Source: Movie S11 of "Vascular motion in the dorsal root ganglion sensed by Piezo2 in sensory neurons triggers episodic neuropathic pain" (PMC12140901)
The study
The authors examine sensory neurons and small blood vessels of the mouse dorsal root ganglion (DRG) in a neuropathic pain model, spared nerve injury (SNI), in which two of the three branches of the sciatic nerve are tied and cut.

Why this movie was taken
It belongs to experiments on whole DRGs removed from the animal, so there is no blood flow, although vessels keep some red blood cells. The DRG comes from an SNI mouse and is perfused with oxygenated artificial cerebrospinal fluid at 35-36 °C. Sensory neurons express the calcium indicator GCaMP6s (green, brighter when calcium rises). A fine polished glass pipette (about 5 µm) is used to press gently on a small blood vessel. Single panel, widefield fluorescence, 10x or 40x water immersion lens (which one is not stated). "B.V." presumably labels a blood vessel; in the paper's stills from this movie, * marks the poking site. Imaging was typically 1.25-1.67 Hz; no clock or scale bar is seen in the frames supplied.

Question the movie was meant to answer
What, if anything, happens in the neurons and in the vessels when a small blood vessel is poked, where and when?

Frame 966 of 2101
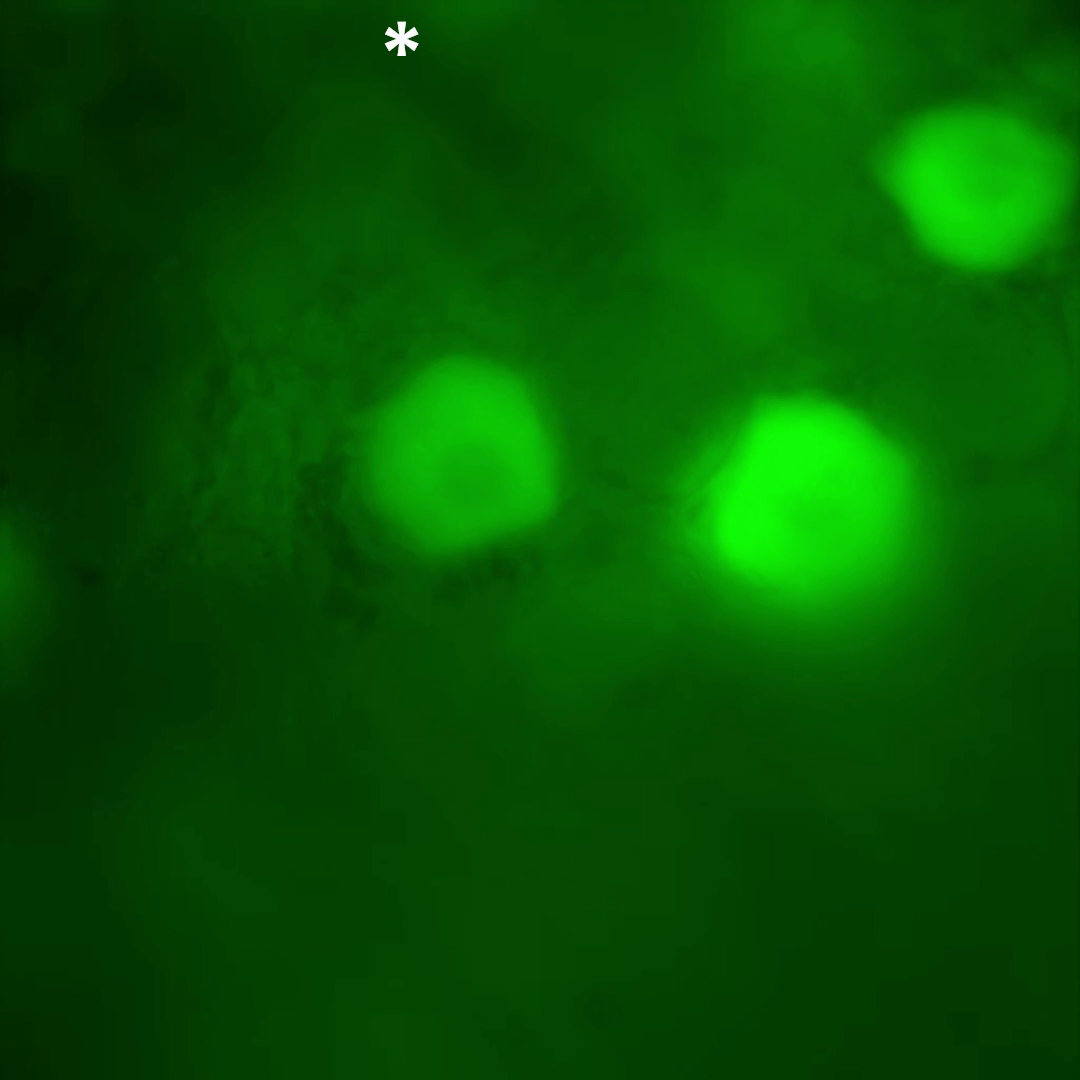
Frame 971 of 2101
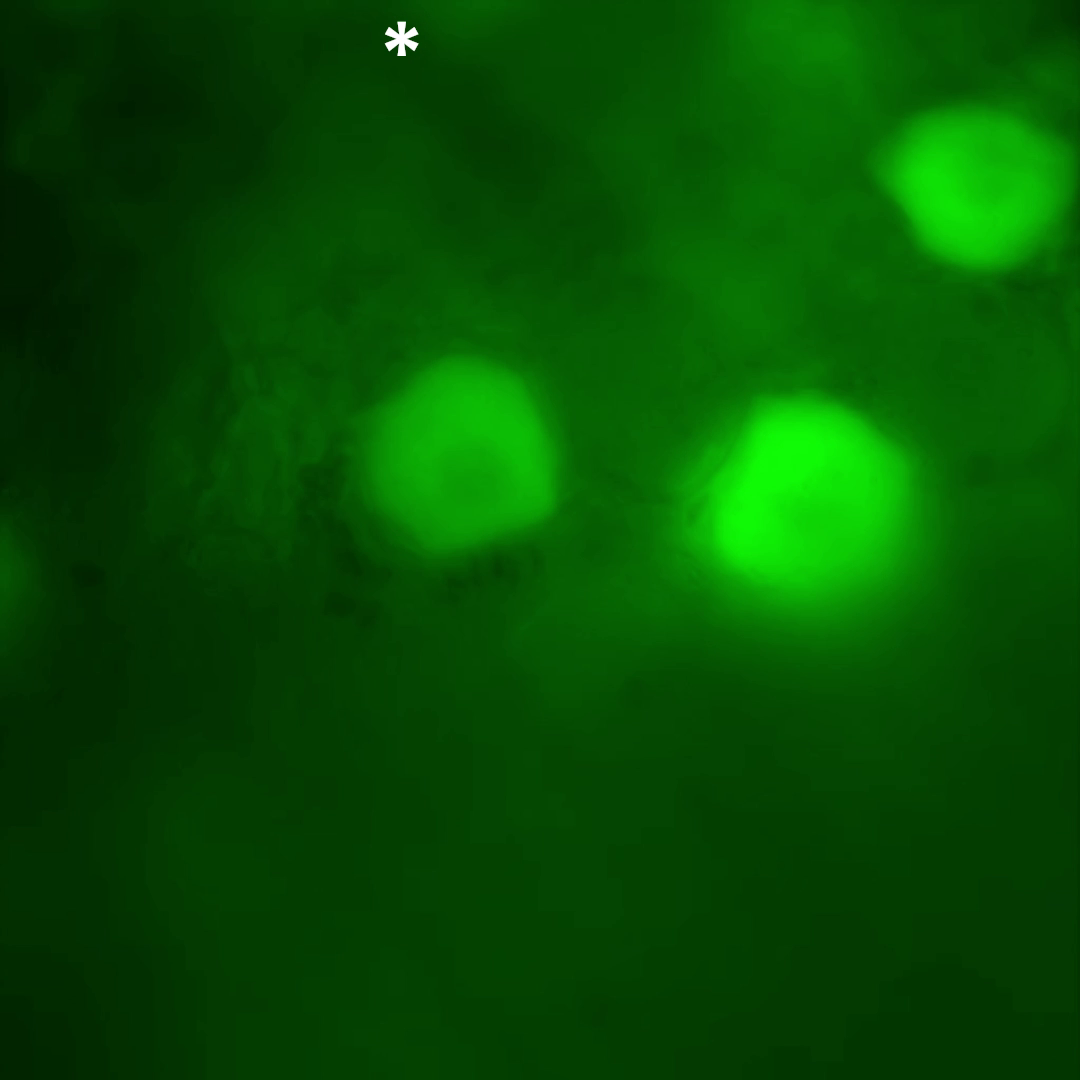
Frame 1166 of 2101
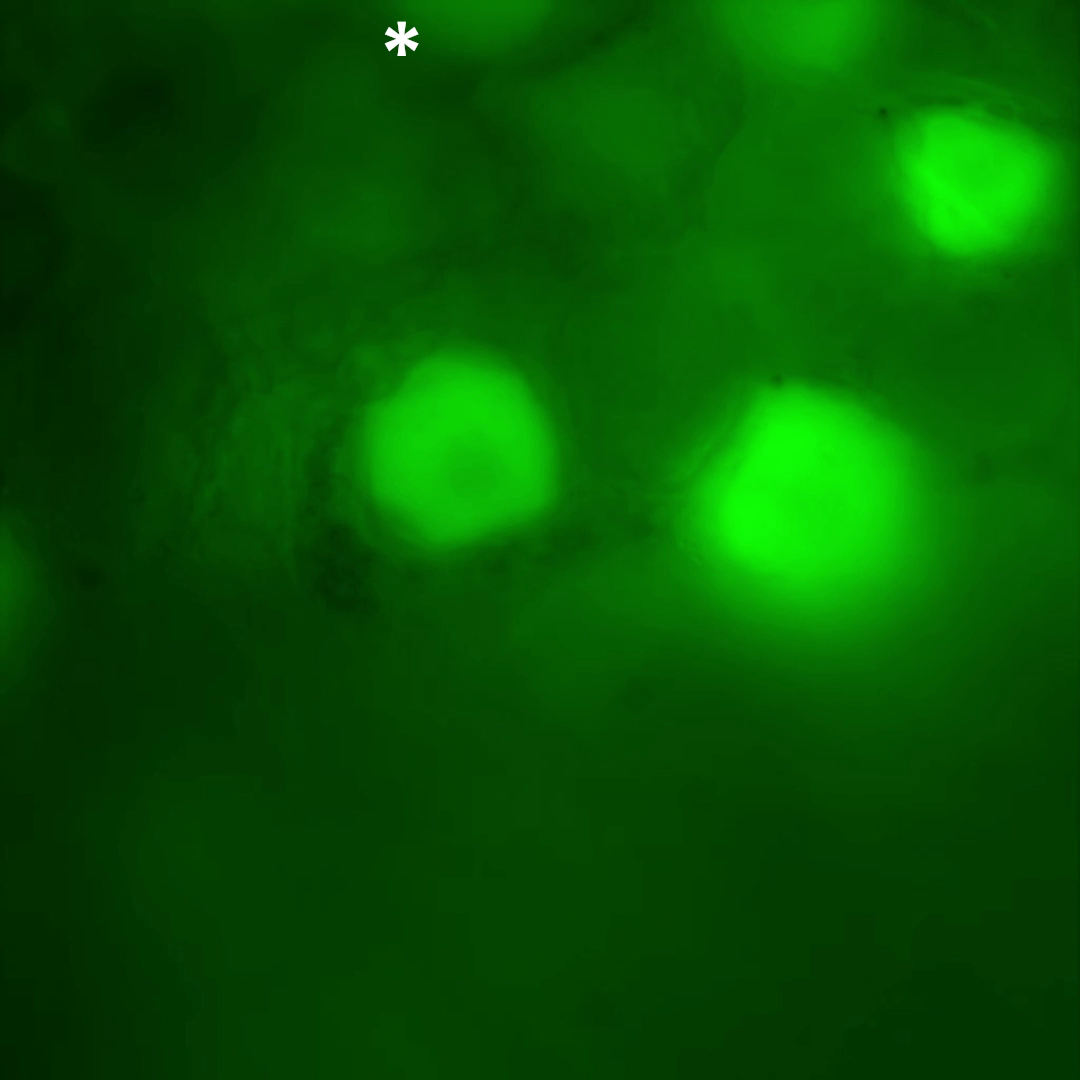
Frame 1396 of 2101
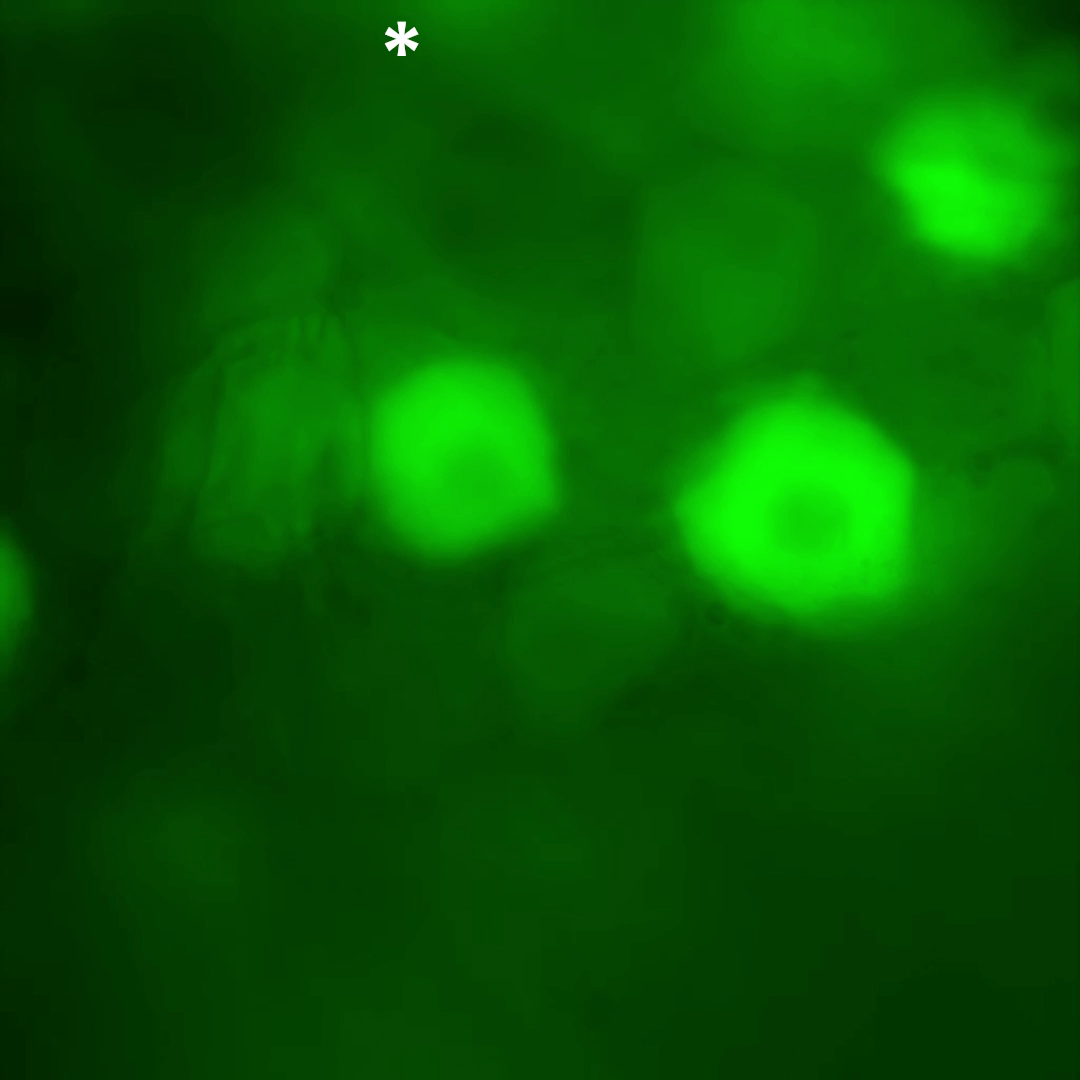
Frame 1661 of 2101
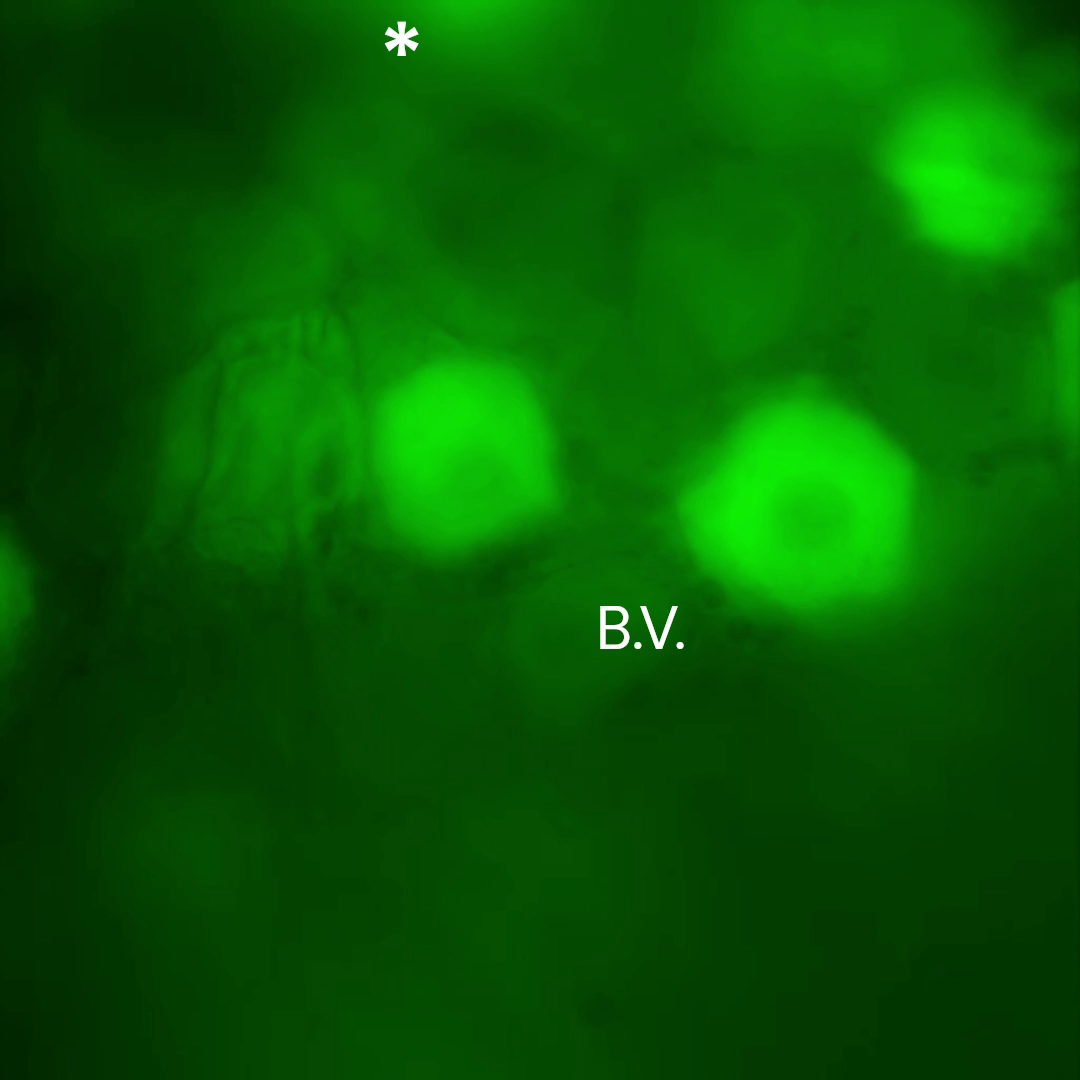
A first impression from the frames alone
An abrupt depth shift comes just before the largest calcium transient and is the best candidate moment of contact. Seen: around frames 1340-1377 the tissue changes depth. The brightest soma regains a crisp nuclear outline, the edge cell blurs and the large dim soma returns. From about 1393, roughly nine recorded images later, the neuron toward the asterisk begins its large transient, and the soma beside the asterisk rises from about 1400. Earlier spells may follow the same order: slide and recoil ending at 221 then a rise from 289, depth change up to 719 then the brightest soma's rise from 821, and depth change by 1133 then a brighter paler soma by 1166. Inference: pushing or releasing the tissue may set off firing after several seconds, a delay more like a chemical or vessel-wall relay than direct mechanical gating. My summary compared the second spell only with its first deep flash (1273-1297), which no displacement preceded, so it underweighted this link. Refocusing by the operator remains a strong alternative.

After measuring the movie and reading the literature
Focus jump before calcium rise probably operator refocusing
The picture does jump in depth once just before one sensory neuron's largest calcium rise, but without any record of when the blood vessel was poked or the microscope refocused the jump cannot be shown to be the poke, and it behaves more like refocusing.

No poke or stage log accompanies this movie, so the moment of contact cannot be tested directly. What follows concerns one jump in one movie.

In this excised, nerve-injured ganglion the whole field changes plane within one recorded image between frames 1337 and 1341, the largest such change after set-up. Eight to ten images later the neuron toward the asterisk brightens from about 89 to 151 grey levels and falls back to 110, while depth is nearly steady, so this is mainly a calcium event. Two corrections: a reverse focus step at 1389 falls on the onset, and the soma beside the asterisk shows focus steps and was already brightening, its clear rise coming later.

Reading the jump as contact is not supported. Depth drifted slowly before it. Using reference images independent of the jump, 14 of 15 comparisons match the early plane better after it than just before it, and the match lasts to 1900-2000. Correcting focus would do this; a five-second press and release should not. The change spans the field without a common sideways direction. In S12, the other ex vivo movie, where the pipette is visible, none of 13 detected rises follows a field-wide change.

Several results go the other way. One of five pipette episodes in S12 coincides with a large field change, so a pipette can displace the tissue. The striped area moves against the rest at 1389. Whole-image matching to 470-520 hardly separates before from after. And motion events in S11 are followed by rises within 60 frames more often than shifted events (11 of 52, p about 0.02); this vanishes at 100 frames, or when the flagged episode is removed (p 0.21).

Of the earlier spells, 719 holds no jump, 221 lies within set-up, and 1133 mixes focus with brightness; a real sideways shift at 429-441 has no onset after it. Contact may have come earlier: the paper's second still resembles frames 420-480. Red-cell motion from about 650 is weak evidence, because such cells also move at baseline in some ganglia (Fig. 7B).

The biology offered, firing some seconds after a poke by way of the vessel, is the paper's own (5-20 s in vivo). I judge refocusing most likely, about 65%. The cause of the jump and its link to the calcium rise remain untested.

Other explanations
A. Pressing or releasing tissue at 1341 set off the rise (first reader), about 15%. For: lag inside 5-20 s; S12 shows a pipette can move the field (1 of 5); in S12 the near cell rises about 15-50 frames after a tip change at 601-640. Against: no return; no pipette visible; 0 of 13 S12 rises follow a field step.
B. Tissue contraction, swelling or bath settling, about 15%. For: slow drift exists. Against: jump within one image.
C. The calcium rise is itself a focus artefact, about 5% (a separate question from A and B). For: the first step at 1389 is shared by several cells. Against: rise and fall at nearly constant depth, second rise after 1700.
Separate question, was contact earlier than 1341? Probably (about 65%), compatible with refocusing. For: Fig. 5G panel 2, captioned as clustered firing, resembles about 420-480 (my visual match); capillary-patch change, read as red-cell motion, recurs at 653-693, 785-825, 1053-1089, 1221-1245. Against: Fig. 7B shows red cells also move at baseline in some ex vivo DRGs; patches respond to focus; association of onsets with these bouts is not significant (p 0.13 and 0.06).
Chemical or vessel relay against direct gating: untestable here without a contact time.

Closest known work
PMC12140901 (opened; nearest): same movie and same delayed response to vessel poking. Left as new: only that S11 contains a depth jump before one neuron's rise, which is a caution about reading the movie, not biology. PMC7318612 (opened in passages): axial movement changes apparent brightness in calcium imaging; same artefact class, two-photon synapses in mouse cortex. PMC11017743 (opened in passages): movement artefact lowers accuracy of detecting DRG GCaMP6s activity; in vivo, no poke. PMC7546852 (opened in passages): review of brain vessel-to-neuron signalling; constriction inhibits firing, unlike here. PMC8190257 and PMC11491361 seen only as search openings.

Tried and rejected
Cannot be run: comparison with poke and stage logs; equal stage movement without contact. 
Association in S11 of rises with four large motion events (437, 1133, 1341, 1389): 11 of 52 within 60 frames; circular-shift p 0.019-0.022, independent placement p 0.066; within 100 frames p 0.40-0.43. This is nominally against my reading. Without the flagged 1340-1400 cluster: 5 onsets, p 0.21, so it rests on the event that suggested the test, and some of those onsets contain focus steps. 31 of 52 rises have no motion event in the prior 120 frames. The 52 rises include repeats of the same cells and shared brightness changes, so they are not independent.
Sharpness over the full frame was dominated by the B.V. label and discarded. The depth proxy is built from the 1341 step; a check replaces it for the return test. Labels cause false jumps at 337, 1477 and 1701 in S11 and about 457 and 904 in S12. Every fourth frame decoded; timing good to about one image. First registration attempt failed.

